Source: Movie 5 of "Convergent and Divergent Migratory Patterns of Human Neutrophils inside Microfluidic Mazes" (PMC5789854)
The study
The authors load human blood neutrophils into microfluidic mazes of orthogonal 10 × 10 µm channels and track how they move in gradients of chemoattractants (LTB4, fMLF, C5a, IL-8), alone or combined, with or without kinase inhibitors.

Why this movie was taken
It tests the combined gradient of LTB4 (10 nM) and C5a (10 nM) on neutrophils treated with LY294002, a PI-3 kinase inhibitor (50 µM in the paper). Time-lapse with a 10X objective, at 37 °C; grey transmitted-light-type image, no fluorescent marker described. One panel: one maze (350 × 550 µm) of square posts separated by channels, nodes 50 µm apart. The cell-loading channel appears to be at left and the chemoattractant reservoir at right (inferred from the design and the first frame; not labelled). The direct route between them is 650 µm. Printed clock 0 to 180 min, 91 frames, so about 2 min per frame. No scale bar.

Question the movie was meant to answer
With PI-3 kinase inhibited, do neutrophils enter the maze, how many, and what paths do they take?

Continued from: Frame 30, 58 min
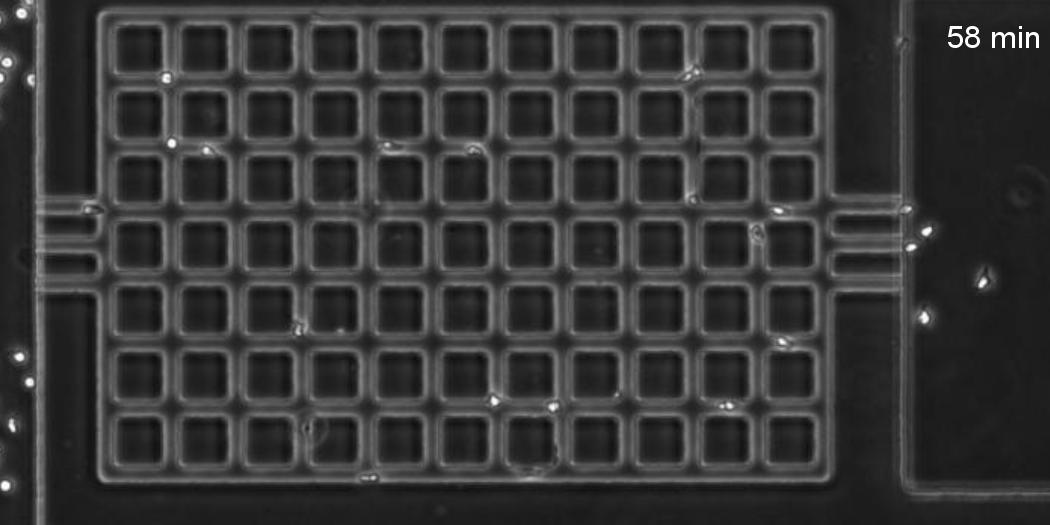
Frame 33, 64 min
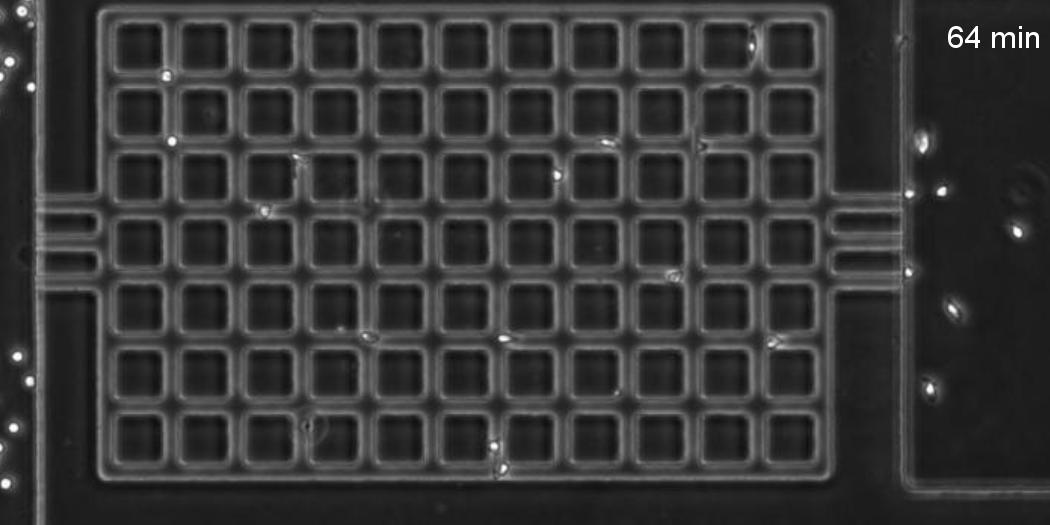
Export under LY294002 now outpaces entry. Three neutrophils in the last columns clear the exit passages by 64 min, two by the uppermost and one by the lowest, with the fastest step near 44 µm/min. No new cell enters, so about 14 remain inside. Only seven cells are visible in the reservoir, up from five, so one may overlap another or have left view. At 62 min five line its wall beside the exits, then several move off, perhaps a brief pull toward the gradient's outlet or LTB4 from newcomers.

Steering stays mixed. One cell turns twice to reach the last column, while another detours to the outer wall, advances one junction and turns back inward. Along the opposite wall, a backtracking cell (about 15 µm/min) meets an oncoming one, and both then occupy the same side channel. Contact or mutual LTB4 attraction could explain that, but so could chance. Elsewhere a follower catches a leader slowed near a junction, and the pair then splits.

The two round cells remain arrested, while the latest entrant reaches about 34 µm/min, so the arrest is not shared by the whole population.

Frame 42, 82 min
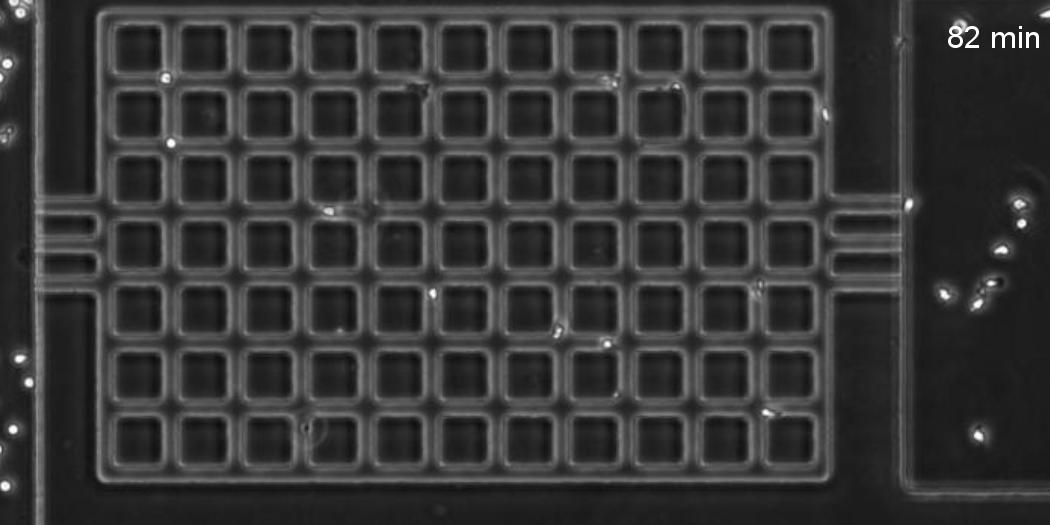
Export still outpaces entry under LY294002. Two neutrophils leave close together through the lowest exit passage and a third through the middle one, while I can identify only one newcomer, leaving about 12 inside. That late entrant covers about 180 µm almost straight in 6 min (about 30 µm/min), so motility and a steady front still coexist with PI3K inhibition. Two round cells, including the first, remain arrested.

Steering is still mixed. One cell near the exits reaches the outer wall, backtracks about 110 µm, then apparently turns reservoir-ward again; another rounds the last column and crawls down the far wall toward the exits. The pair that met at 64 min soon parts in opposite directions, which weakens the case for lasting mutual attraction.

About ten cells are now visible in the reservoir, still changing shape. Three converge by 80 min and others lie close by, possibly through self-made LTB4 or residual gradients, though chance encounters could do the same.

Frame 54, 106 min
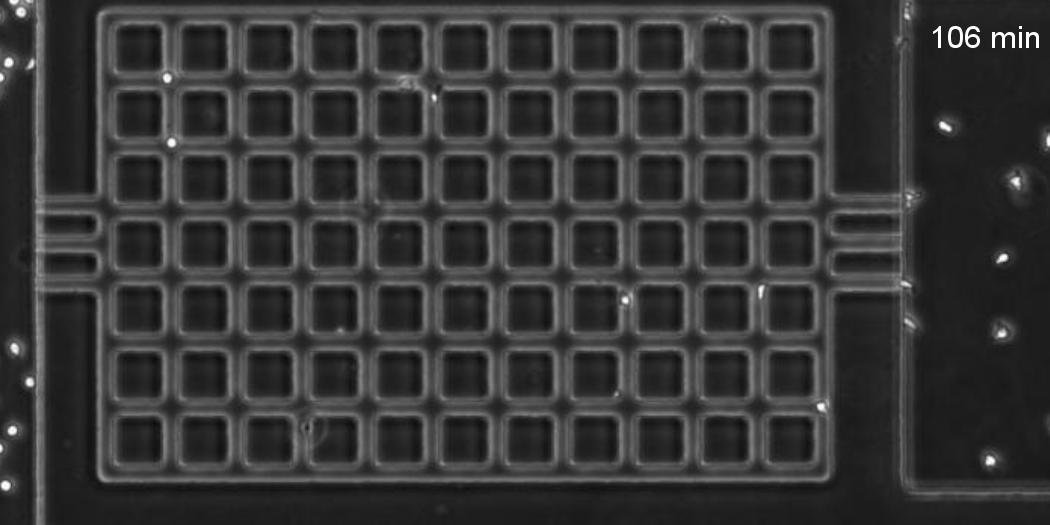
The maze is draining under LY294002. At least four neutrophils leave: one crosses the lowest exit passage by 86 min, then two in tandem through the uppermost and one through the lowest by 98 min. Another reaches the lowest passage's outlet at 106 min, while I can identify only one newcomer, leaving about eight inside. Cells on direct approaches to the exits still average about 25–30 µm/min, so fading entry does not reflect lost motility; a flattening gradient or depletion of responsive cells could explain it.

Steering failures are local. The newcomer touches the first round cell at 92 min, nudging it about 1 µm without restarting it, then zigzags between rows. Two thin, spread cells circle posts beside the outer wall. One stays around the same post from about 86 to 102 min before moving off; the other rounds a post nearer the exits between 88 and 98 min and then wraps its neighbour, perhaps from unstable front selection. At least one compact cell lingers around a far corner instead of following the wall to the exits.

The reservoir cluster disperses by 86 min and later groupings are brief, arguing against sustained swarming. Both round cells remain arrested.

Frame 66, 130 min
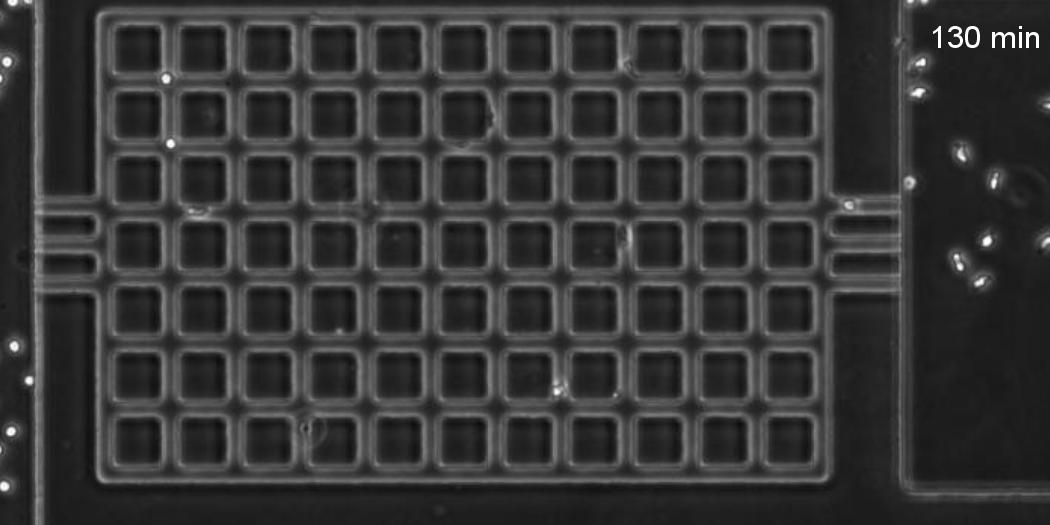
Motility persists under LY294002, but direction is weakening, and a neutrophil re-enters the maze from the reservoir. The cell at the lowest outlet at 106 min leaves, another clears that passage by 112 min and one the middle passage by 116 min. At 120 min a cell lies in the reservoir end of the lowest exit passage, where no cell from inside could have come from, and by 122 min it is at the maze end. It penetrates about one column and turns into the uppermost exit passage by 130 min. Meanwhile another cell crawls back about 125 µm (near 16 µm/min) before turning reservoir-ward again. A fading gradient or receptor desensitisation could explain this, but neither is visible.

The two thin, spread cells move from post to post. One has shifted to a diagonally adjacent post by 108 min and circles it; the other reaches the second-last column, stretches along a channel, retreats, and by 122 min wraps the post it circled earlier. Weak rear contraction or competing fronts could keep them following walls. A compact cell crosses about four rows sideways before turning toward the reservoir.

One newcomer has entered, leaving about eight inside, including both arrested round cells. Brief reservoir groupings again disperse.

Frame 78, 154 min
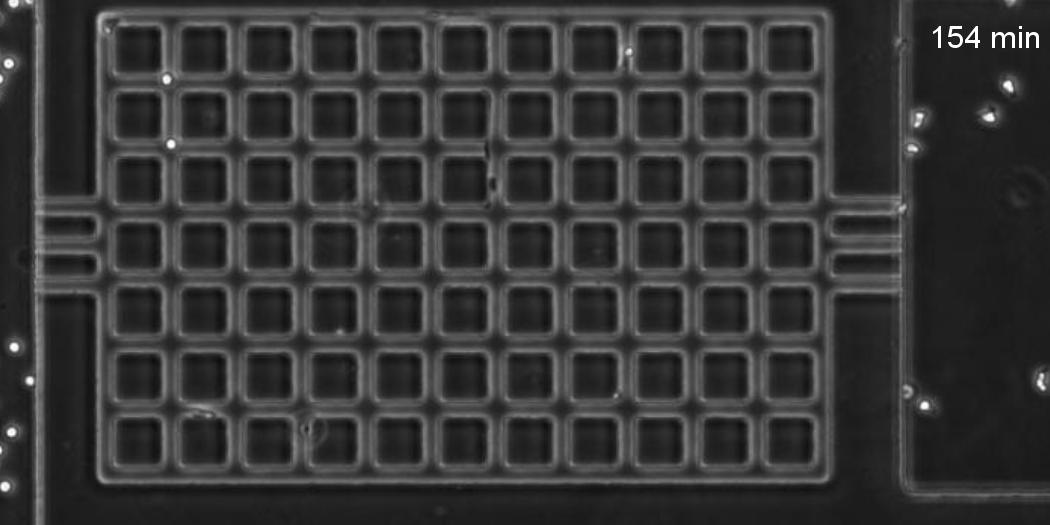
Motility outlasts direction under LY294002: neutrophils inside the maze now drift mostly back toward the entries. One cell loses about 285 µm by 150 min, the last 200 µm in a run along an outer wall at about 25 µm/min, then turns inward. The last newcomer advances at about 40 µm/min, reverses after 138 min and reaches a near-wall corner by 150 min. It then probably shuttles along the near wall toward the entries and returns to the corner by 154 min, so it has lost its course but not its speed. Another reaches the lowest exit passage but probably turns back there. Such coordinated crawling argues against exhaustion; a flattened gradient, receptor desensitisation or LTB4 from other cells could all redirect it.

Both thin cells leave the posts they had wrapped, so that behaviour was not a permanent trap: one bends around a further post and then creeps back along the outer wall, the other slips one row sideways.

The re-entered cell in the uppermost exit passage has gone back to the reservoir by 134 min. With no new entry, about seven remain inside, including both arrested round cells. Most loading-channel cells stay round and almost immobile, which favours depletion of responsive cells. A reservoir cell now touches the uppermost outlet, perhaps probing it.

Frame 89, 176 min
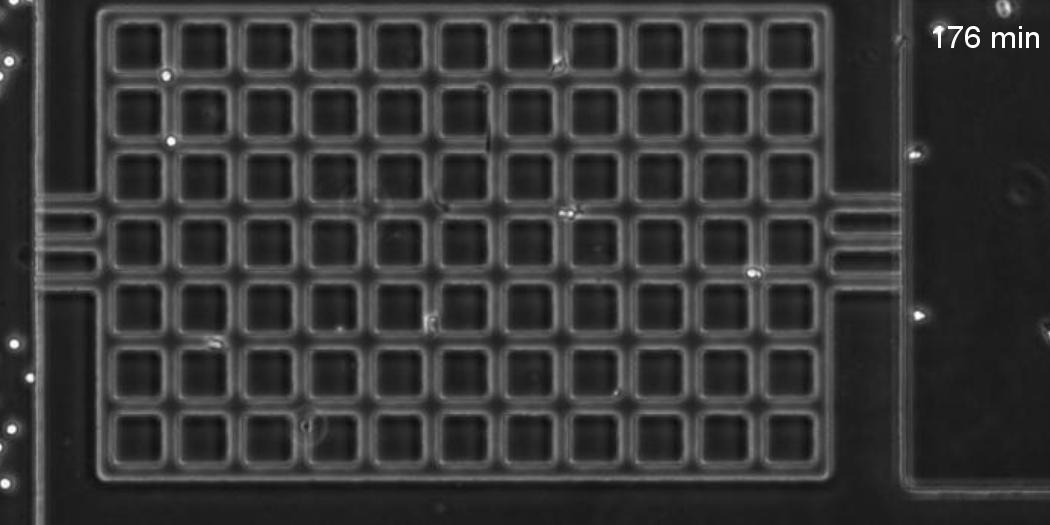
Traffic through the maze has now reversed. Under LY294002, neutrophils re-enter it from the reservoir, and none is seen leaving. The cell probing the uppermost outlet reaches that passage's maze end by 158 min, and a second follows the same way by 168 min, repeating the re-entry seen near 122 min. A third pokes into the middle outlet at 166 min but has probably withdrawn by 168 min. One entrant then runs back along a midline row at about 23 µm/min, while the other lingers near the last column. A flattened gradient, desensitised receptors or attraction to cells inside could explain this, as could random exploration.

The cell in the near-wall corner leaves along the outer wall at about 35 µm/min, then probably zigzags toward the midline and meets a cell from the opposite half near 172 min. By 176 min the two are apart, one heading back toward the entries, so no lasting attraction is evident.

The thin cell on the outer wall reverses reservoir-ward, while the other barely moves. With no new entries from the loading channel, about nine cells are inside, including both arrested ones. Motility without sustained direction now prevails.

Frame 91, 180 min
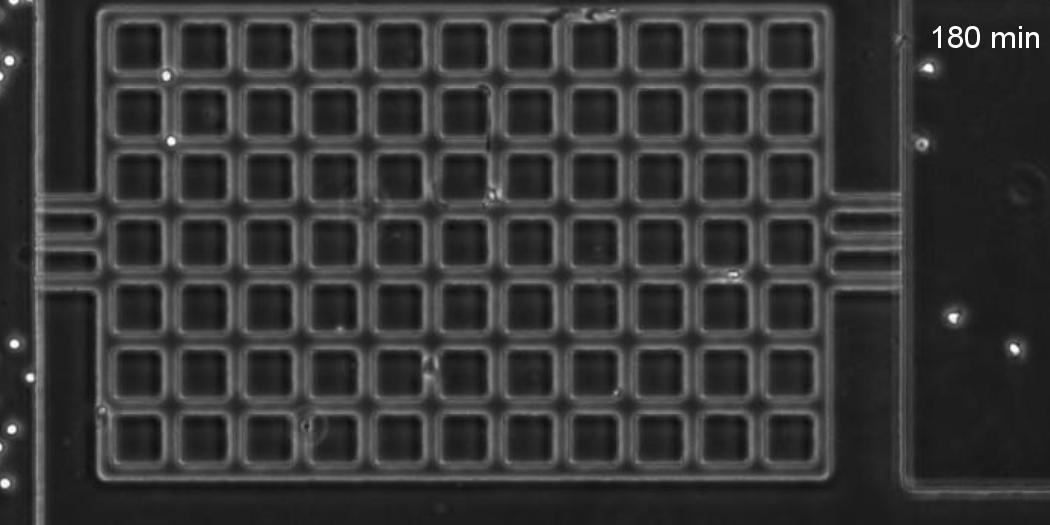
Neutrophils end the movie motile but without a shared direction under LY294002. The cell heading back toward the entries runs about 63 µm at 32 µm/min, then turns along the near wall away from the entry passages at nearly 40 µm/min, so it is not simply retracing its route. Near the last column, another probes a side channel and returns. A midline cell backtracks at 14–18 µm/min, then turns toward a thin, spread cell, while one first reaches the outer wall and overlaps the other thin cell there. Attraction by self-made LTB4 is possible, but shared channels could explain both meetings.

Nobody enters or leaves; about nine cells remain, including both arrested round ones. Over 180 min, PI3K inhibition therefore still allowed well over a dozen neutrophils to cross, by mixed straight and wandering routes, before bias faded. Parallel pathways or residual PI3K probably suffice; measuring the drug's effect needs untreated cells.

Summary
Neutrophils probably entered this maze in response to LTB4 and C5a, whose Gi-coupled receptors normally drive actin at the front partly through PI3K. With LY294002 present, crawling must rely on parallel routes such as p38 or on residual PI3K activity; the movie cannot separate these. The first cell was inside by 2 min, possibly helped by loading flow, and clear crawling followed by 6 min. A burst put about 12 cells inside by 16 min, and a second wave raised this to about 19 by 38 min. The first two crossed by 42 min, and export outpaced entry from about 64 min. Speed held at roughly 18–21 µm/min on average, with steps up to about 40, but direction faded: net progress toward the reservoir fell from just over half of the path crawled (16–64 min) to about a third (82–106 min) and near zero or slightly negative after 130 min. One cell re-entered from the reservoir at 120–122 min and left again; two more re-entered by 158–168 min. At 180 min about nine remained inside, seven probably still motile. A flattened gradient or desensitised receptors could explain the loss, and the best-directed cells had already left.

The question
The movie answers this partly. Neutrophils do enter under LY294002: by frame-to-frame counts roughly 26, most by 38 min, of which about 19 reached the reservoir between 42 and 118 min. Uncertain links make both totals approximate. Paths were mixed. Some cells ran straight across about six junctions (by 38 min) or followed outer walls to the exits (44–58 min); others zigzagged, reversed or circled posts (especially 82–154 min). Two arrested near the entries (38, 82, 180 min). Whether inhibition changed numbers or routes stays open: there is no untreated control for this gradient, the paper's untreated companion movies use other doses and differ widely in cell number, and neither the gradient nor PI3K activity is visible.

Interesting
First, two round neutrophils stayed arrested at neighbouring junctions while others passed, and contact with a newcomer at 92 min did not restart the first. Both had crawled in, so they lost motility early; this could reflect polarity failure, drug sensitivity or death. A similar round, fixed cell sits near the entries in the paper's untreated LTB4 movie, so the drug need not be the cause. Viability dye, an actin reporter and drug washout would help.

Second, thin, spread neutrophils wrapped one post after another (about 84–146 min). This could mean weak rear contraction or competing fronts. Untreated cells in the LTB4 movie also wrap posts, so the behaviour is not specific to LY294002, though its frequency might change. I am fairly sure of the behaviour, unsure of the cause. Imaging myosin and PIP3 reporters with and without LY294002, and with a selective PI3Kγ inhibitor, would test it.

Third, direction faded before motility, and neutrophils re-entered from the reservoir. Gradient decay, receptor desensitisation or LTB4 from cells inside could explain this. I am confident of the re-entry, unsure of its cause. A fluorescent tracer, a refreshed gradient, and BLT1 or LTB4-synthesis blockers could separate these.

